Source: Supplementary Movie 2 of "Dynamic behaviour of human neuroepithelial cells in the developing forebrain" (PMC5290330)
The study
The authors film progenitor cells in living slices of first-trimester human forebrain (gestational weeks 8-10) and in organoids grown from human stem cells, and compare cell behaviour around division.

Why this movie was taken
To follow individual neuroepithelial cells in a cultured slice, about 250 µm thick. No mutation or drug is described. A CMV-GFP adenovirus labels scattered or many cells; green shows whole-cell shape, not a specific structure. Single panel, basal side up and apical (ventricular) side down, as labelled. Movies are maximum projections of confocal stacks. If Movie 2: one image every 6 min over 65 h, scale bar 40 µm; arrowheads, if present, mark parent nucleus (yellow), basal process (blue) and daughter cells (magenta, white). No clock is visible in the two frames seen.

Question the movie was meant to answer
How do the position and shape of neuroepithelial cells, including their basal processes, change before, during and after division?

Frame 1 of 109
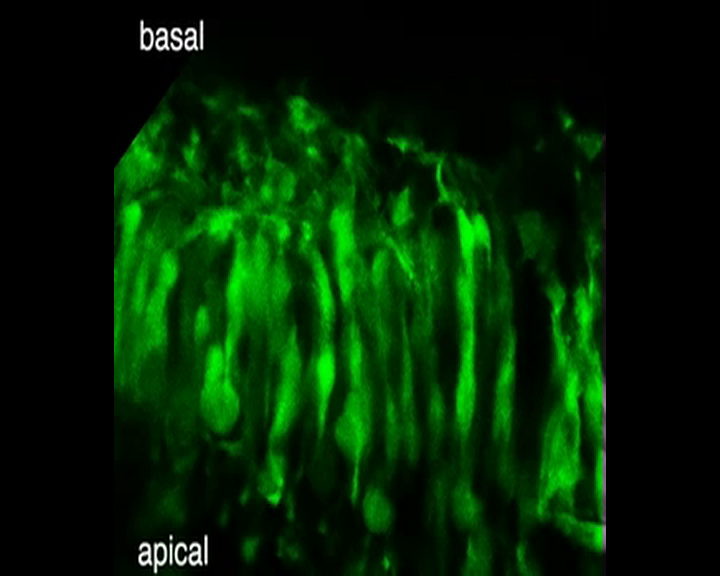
The early human forebrain wall is a pseudostratified neuroepithelium: each progenitor spans from the ventricular (apical) surface, where adherens junctions hold it to its neighbours, to the basal lamina. Its nucleus travels along this thin column with the cell cycle. In neuroepithelia generally, S phase occurs basally, then actomyosin and microtubule motors carry the nucleus apically in G2 so that mitosis happens at the ventricle, where the centrosome and primary cilium sit. Staggering nuclei this way packs many dividing cells onto a limited apical surface. The movie probes what happens to cell shape, and especially the basal process, through that cycle.

At the start, the slice keeps this architecture. Virally expressed GFP fills many slender cells aligned along the apicobasal axis, and their swollen cell bodies lie at different depths, as expected of an unsynchronised population. One cell body tapers into a thin process pointing apically. Nearer the ventricle, a rounded cell has a thick basal extension and another looks nearly spherical; they may be approaching mitosis, but without a chromatin marker they could also be rounded, detached or dying cells. Basally, the columns give way to irregular cell bodies and obliquely or tangentially running processes, probably young neurons mixed with progenitor basal endings.

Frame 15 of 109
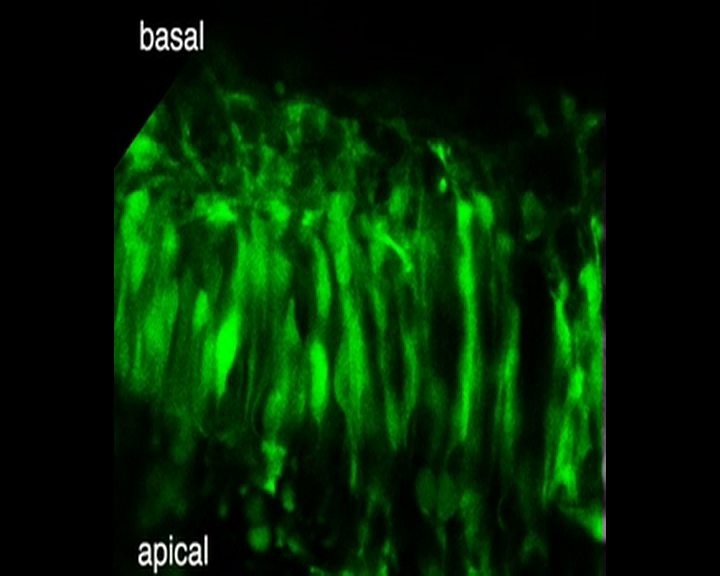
Several progenitors pass through mitosis and resume a columnar shape, showing how a pseudostratified wall proliferates without losing its architecture. The central cell with the thin apical process rounds up and becomes two side-by-side spheres, then spindle-shaped bodies extend basally from the same place, as expected if the daughters re-elongate. The apical thread persists beneath the pair, so this division may lie short of the ventricle, although projection could superimpose a neighbour's process. Nearer the ventricle, the nearly spherical cell also splits into a side-by-side pair, so it was dividing rather than dying.

In the brightest column, the lower swelling narrows to a strand, an ovoid body at its tip becomes two, and these lengthen on either side of the strand before the column thickens again. This suggests that a basal process stays in place while cytoplasm shifts apically for mitosis and later flows back, although the strand is brighter than the bodies and could belong to an overlapping cell.

On the left, the cell earlier noted as rounded, with a thick basal extension, elongates in place. A brighter cell beside it gathers into a compact spindle and moves apically, probably the approach to mitosis. The central apical thread bends around a dark, rounded gap and straightens, perhaps because an unlabelled neighbour rounded up. By the end, another rounded pair lies nearer the ventricle, probably a separate division.

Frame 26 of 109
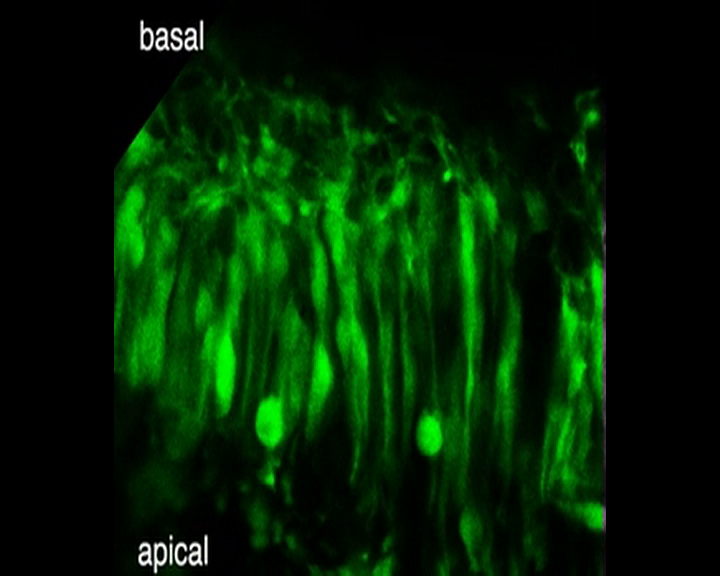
The progenitors are going through mitosis out of step, each drawing its cytoplasm into a sphere near the apical edge of the labelled columns. The brightest spindle-shaped cell on the left shows this best: it swells, drops apically within about three frames while its basal side narrows to a teardrop, rounds up, then looks slightly notched and is elongated again by now. In zebrafish retina too, the apical step just before mitosis is brief and rapid (PMC2791877). This cell probably divided, with a daughter re-extending, though two daughters are not clearly resolved. Rounding probably reflects mitotic cortical actomyosin and osmotic swelling.

Mid-wall, another cell rounds beneath a thin basal strand and splits into two obliquely stacked bodies, and a spindle soon occupies the site. Two further cells have just rounded. The one in the middle of the wall keeps a hair-thin basal thread, while the one nearer the left cell has no obvious process. The oblique basal process seen earlier thins and fades, perhaps by retraction. Human neuroepithelial cells transiently lose the basal process during division (PMC8054913). The left cell fits that, but dim neighbours could hide a remaining strand, so my earlier idea that the process stays in place should not be generalised.

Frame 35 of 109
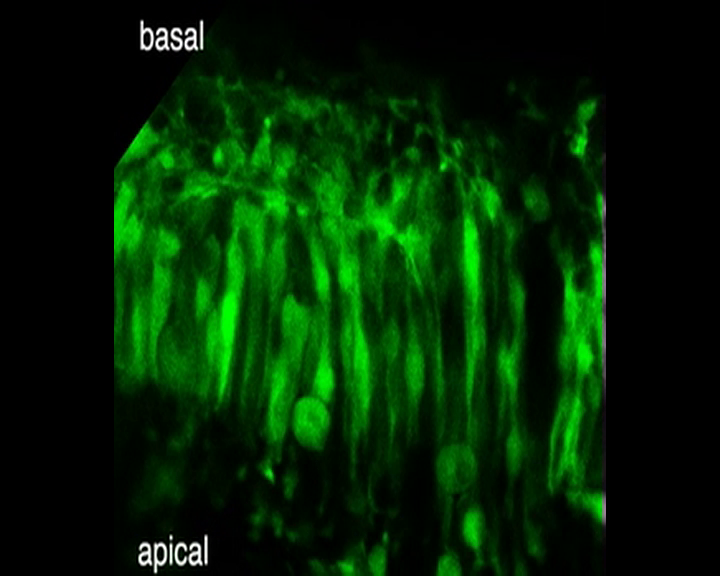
Division here outlines how the wall keeps its columns: the furrow cuts between sister cells along the apicobasal axis, and both then re-elongate. The rounded cell without an obvious basal process becomes heart-shaped, its notch opening on the basal side, then forms two side-by-side bodies still joined apically. Basal-to-apical furrowing is known from other neuroepithelia, where it keeps both daughters attached at the apical junctions. A broad, blunt-ended column then occupies the site, but a dimmer cell already stood beside the sphere before cleavage, so the column is at least partly that neighbour and daughter regrowth cannot be separated from it. At the left edge, another pair separates side by side and soon lengthens.

The other rounded cell, with the hair-thin basal thread, becomes a spindle without a resolved cleavage, moves basally and narrows, as a thicker oblique process appears farther basally along a similar path. Cytoplasm may be re-entering a retained process, but the link is uncertain.

Meanwhile, the bright left cell lengthens and shifts its cell body basally, consistent with post-mitotic nuclear return, and more slowly than it had dropped apically. Two new spheres have formed apically, probably cells entering mitosis; their darker interiors might reflect GFP exclusion by chromosomes.

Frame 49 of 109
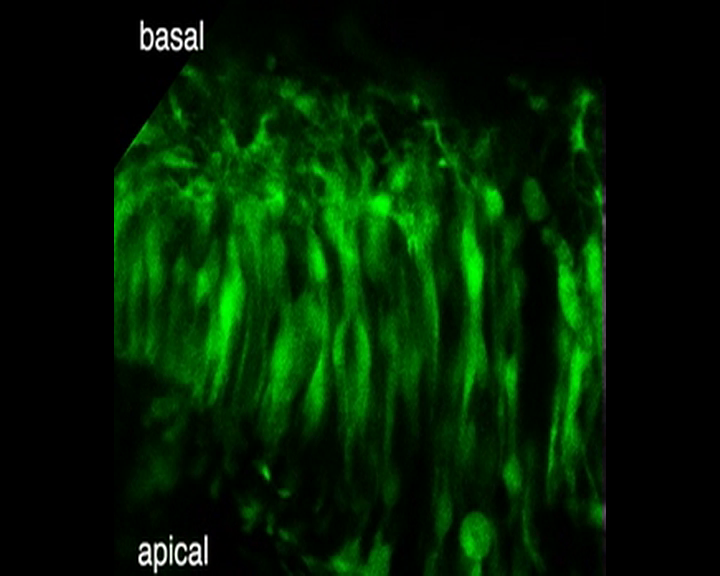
Mitosis is only a brief interruption of the columnar state here. The upper of the two apical spheres becomes two-lobed almost at once, and lumpy, notched bodies occupy that site before giving way to spindles that lengthen along the apicobasal axis, probably daughters re-polarising. Its lobes are stacked obliquely, so not every cleavage clearly follows the side-by-side geometry I described, although projection through neighbours could mislead. The lower sphere also splits, into two slightly offset bodies that narrow and lengthen within a few frames. The bright left cell stays elongated throughout, as expected of interphase.

The broad, blunt-ended column loses its basal end instead of lengthening. It may have withdrawn apically and contributed to the lumpy bodies.

Nearest the ventricle, a spindle-shaped cell curves around a dark oval and straightens, perhaps because an unlabelled neighbour rounded up against it. The same cell then swells into a sphere on a short apical stalk, probably entering mitosis while still apically attached. Mid-wall, two processes bow around a dark, lens-shaped gap, perhaps an unlabelled neighbour's cell body.

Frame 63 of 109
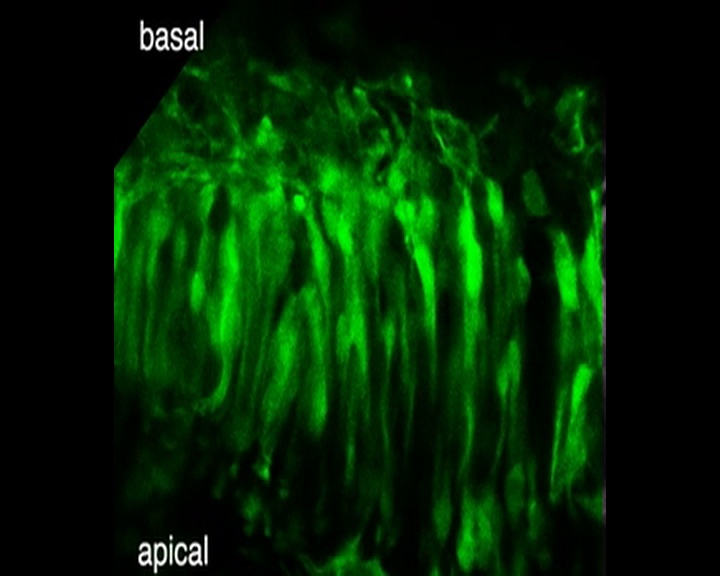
The progenitor rounded up nearest the ventricle completes division: its sphere becomes a cluster of lobes above the short apical stalk, then narrow spindles replace it. This supports my reading of mitosis while still apically attached. Soon afterwards, an ovoid body at the same site becomes two side-by-side spheres, which are elongating by now. That is too quick for a daughter to have completed another cycle, so a neighbour probably divided at the same apical site. A dimmer cell beside this site also rounds, splits into two obliquely stacked bodies and lengthens.

At the apical edge of the mid-wall columns, a spindle swells into a sphere, shrinks to a smaller ovoid and lengthens back into a column. It may have divided, but no second body separates clearly from the neighbouring columns.

The bright left cell remains elongated and its cell body drifts basally, while its thin apical process now curves around a dark, rounded gap, perhaps an unlabelled neighbour that has rounded up. The tall column right of centre concentrates its cytoplasm basally above an apical thread, consistent with interphase. The lens-shaped gap closes from its basal end, perhaps because an unlabelled cell body moved apically.

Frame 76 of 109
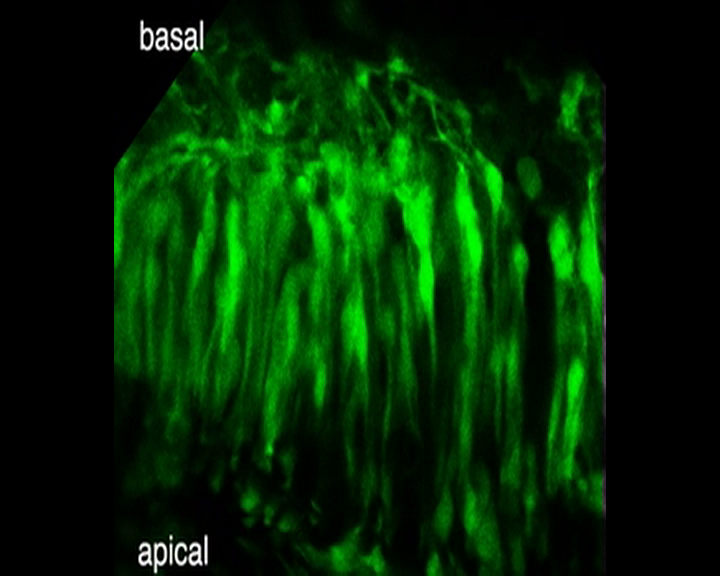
A further progenitor divides close to the ventricle, giving the clearest sequence yet. A dim ovoid cell on the right rounds into a full sphere for about three frames, splits into two side-by-side spheres, and by now elongated profiles occupy the site. Rounding and recovery are brief, and the pair lies across the apicobasal axis, as expected if both daughters keep an apical foothold, though the junctions are unlabelled. A second, fainter sphere appears at the apical edge of the left columns and is soon lost, without resolvable daughters.

The bright left cell keeps roughly its depth while its curved apical process straightens as the dark gap beside it closes. This fits a process pushed aside by an unlabelled rounded neighbour and then released; the straightened process is thin and dim, with no sign of detachment. The small ovoid cell beside it lengthens and rises, consistent with interphase nuclear return. Right of centre, a column swells at its basal end, probably as cell bodies accumulate there. Among the basal endings, a dark round gap opens and persists, perhaps an unlabelled cell body pushing between labelled neighbours.

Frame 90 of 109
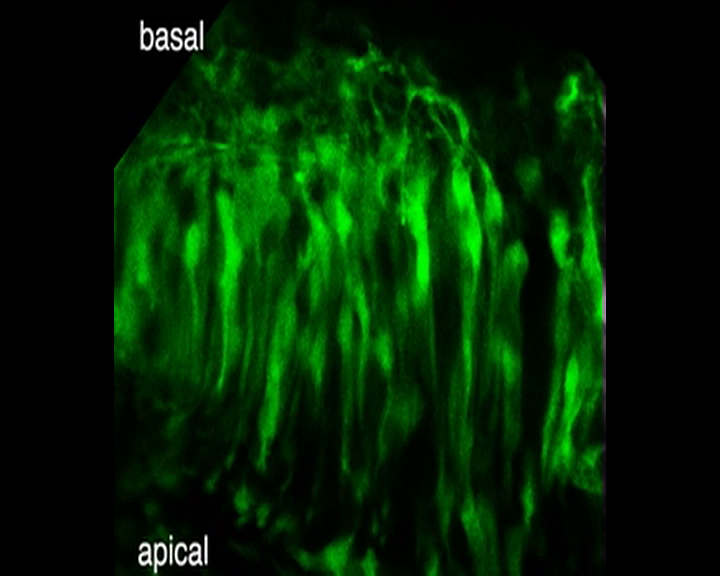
Progenitors keep entering mitosis out of step, and cells around them yield and recover. Close to the ventricle, an ovoid cell rounds into a sphere; two blank frames then hide what follows, and when the image returns the sphere is gone and two rounded lobes lie side by side just next to its place before columnar profiles return. A bulky neighbour already stood where the lobes appear, so the pair may be that neighbour's daughters, but the gap leaves this unresolved. Dim spheres also come and go at the apical edge of the left columns, and another broad, rounded body now appears right of centre. Most tellingly, a thin, straight apical process bows around a dark sphere and is straight again after the gap, probably because an unlabelled neighbour rounded up. The process bends without visibly breaking.

The bright left cell stays basal and columnar, and its slender apical process stands out clearly again, showing that it was retained. The central spindle resolves into two slim strands around a narrow gap. Because it never rounded, these are more likely separating neighbours than new daughters. Right of centre, the column's swollen basal end narrows and a thin, beaded process emerges beside it, perhaps a remodelling basal extension.

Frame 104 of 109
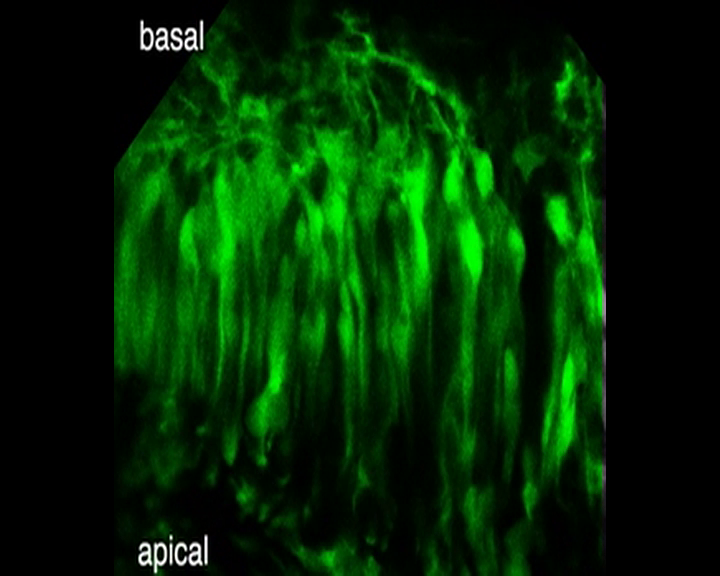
The spindle left of centre now raises a question about mitotic entry. It stays slender for most of the interval, then a ball appears abruptly at its apical end beneath a bright neck. Its cytoplasm may be gathering apically for division, but the ball is dimmer than the neck and a dark seam separates them at first, so a neighbour rounding up just there is at least as likely; no cleavage has followed yet. The broad body right of centre narrows to a teardrop and is lost without visible daughters. Bright, rounded cells also come and go at the left edge, and a thin apical process briefly bows around another.

Basally, movement is slower. The tall column right of centre resolves into two stacked cell bodies, and the neighbouring cell rises beside the upper one, then stays there beneath the same bundle of branched basal processes. This fits basal nuclear migration, or young neurons settling; shape alone cannot decide. The thin beaded process beside the swollen column shrinks to short, lumpy protrusions, so it was probably retracting rather than extending.

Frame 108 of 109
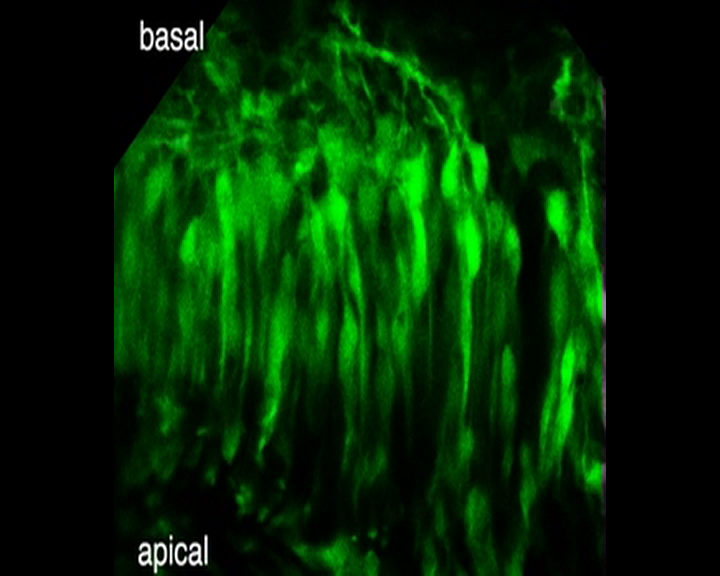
No sustained mitotic sphere forms at the spindle left of centre. The ball at its apical end flattens into the column almost at once, and by now a slender cell tapers to a bright, thin apical end while its broader part lies more basally. A rapid division with re-elongating daughters could look like this, but no furrow or pair is resolved. Mitotic entry therefore stays unproven: the ball could equally have been a transient bulge of cytoplasm or an overlapping neighbour that rounded up.

Basally, the two neighbouring cell bodies hold their places beneath the branched bundle. Below them, the stacked cell's apical process sharpens into a bright, tapering strand, and a faint thread passes between the upper pair toward the bundle. If that thread belongs to the lower cell, it keeps processes in both directions, favouring an interphase progenitor over a settling neuron. A contrast thus persists to the end: apical shapes change quickly, while basal arrangements shift slowly.

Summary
Human forebrain progenitors span a pseudostratified wall. In neuroepithelia generally, nuclei move apically for mitosis and return basally, so many cells can divide at a limited ventricular surface. Here, GFP-filled cells kept that columnar order while rounding up out of step, mostly near the apical ends of the labelled columns. Three cells formed pairs within the first eight frames. The bright left cell moved apically, dropped the last step in about three frames, rounded at frame 22 and re-elongated by frame 26, then returned basally more slowly and stayed columnar. Further cells split at frames 20, 27-28, 31-32, 36, 37, 50, 54, 60 and 71, and a pair followed at frame 85. Where the sequence is clear, spheres lasted only a few frames before splitting, and spindles soon replaced the pairs. Basally, cell bodies rearranged slowly, and two ended beneath a branched bundle (frames 104-108).

The dense labelling and absence of arrowheads, scale bar and clock fit Movie 1 (gestational week 9). The 6 min interval, 65 h and 40 µm bar belong to the sparsely labelled, arrowed Movie 2 and should not be applied here. Frame numbers are the only secure times; frames 83, 84 and 109 are blank.

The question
Partly answered. Before division, cell bodies move apically and round up, often on an apical thread or short stalk. During division, paired bodies appear, most clearly side by side (frames 6-7, 27-30, 31-33 and 71-72), though others look oblique (frames 20, 37 and 54). Afterwards, columnar profiles return and some cell bodies move basally.

The basal process is less certain. Human neuroepithelial cells in organoids transiently lose it during division (PMC8054913). Here, the left cell narrowed basally before rounding and was later columnar, compatible with withdrawal and regrowth or with a strand too dim to see. In the brightest column, a strand persisted while two bodies formed at its tip (frames 4-8), and spheres at frames 18 and 24-26 lay beneath thin strands, favouring retention in some cells unless neighbours overlap. Dense labelling and projection prevent secure tracking of daughters or inheritance of the process.

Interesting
1. Apical processes bow around dark or dim spheres, then recover (frames 10-13, 62-68, 78-85 and 99-100), and one cell wraps around a dark oval (39-43). Unlabelled neighbours probably push them aside as they round for mitosis. In another study of embryonic neuroepithelium, rounding M-phase cells push neighbouring processes, whose recoil helps propel daughter nuclei basally (PMC5931692). Confidence is moderate; test with membrane and chromatin labels, measuring process curvature with and without myosin inhibition.

2. Right of centre, loose basal processes become a thicker, branched tangential bundle above two tapering cell bodies (frames 63, 90, 108). Young neurons may be sending processes along a shared path, but these could be progenitor endings drawn into focus. Confidence is low; test by sparse labelling, then staining the same slice for SOX2, doublecortin and axonal markers.

3. A pair at frames 6-7 appears above a persisting apical thread, and several spheres lie well short of the deepest labelled cells. Some divisions may occur away from the ventricle, or the surface may slope through the slice. Confidence is low; test with chromatin, centrosome and ZO-1 labels in three dimensions, plus PAX6 and TBR2 staining.

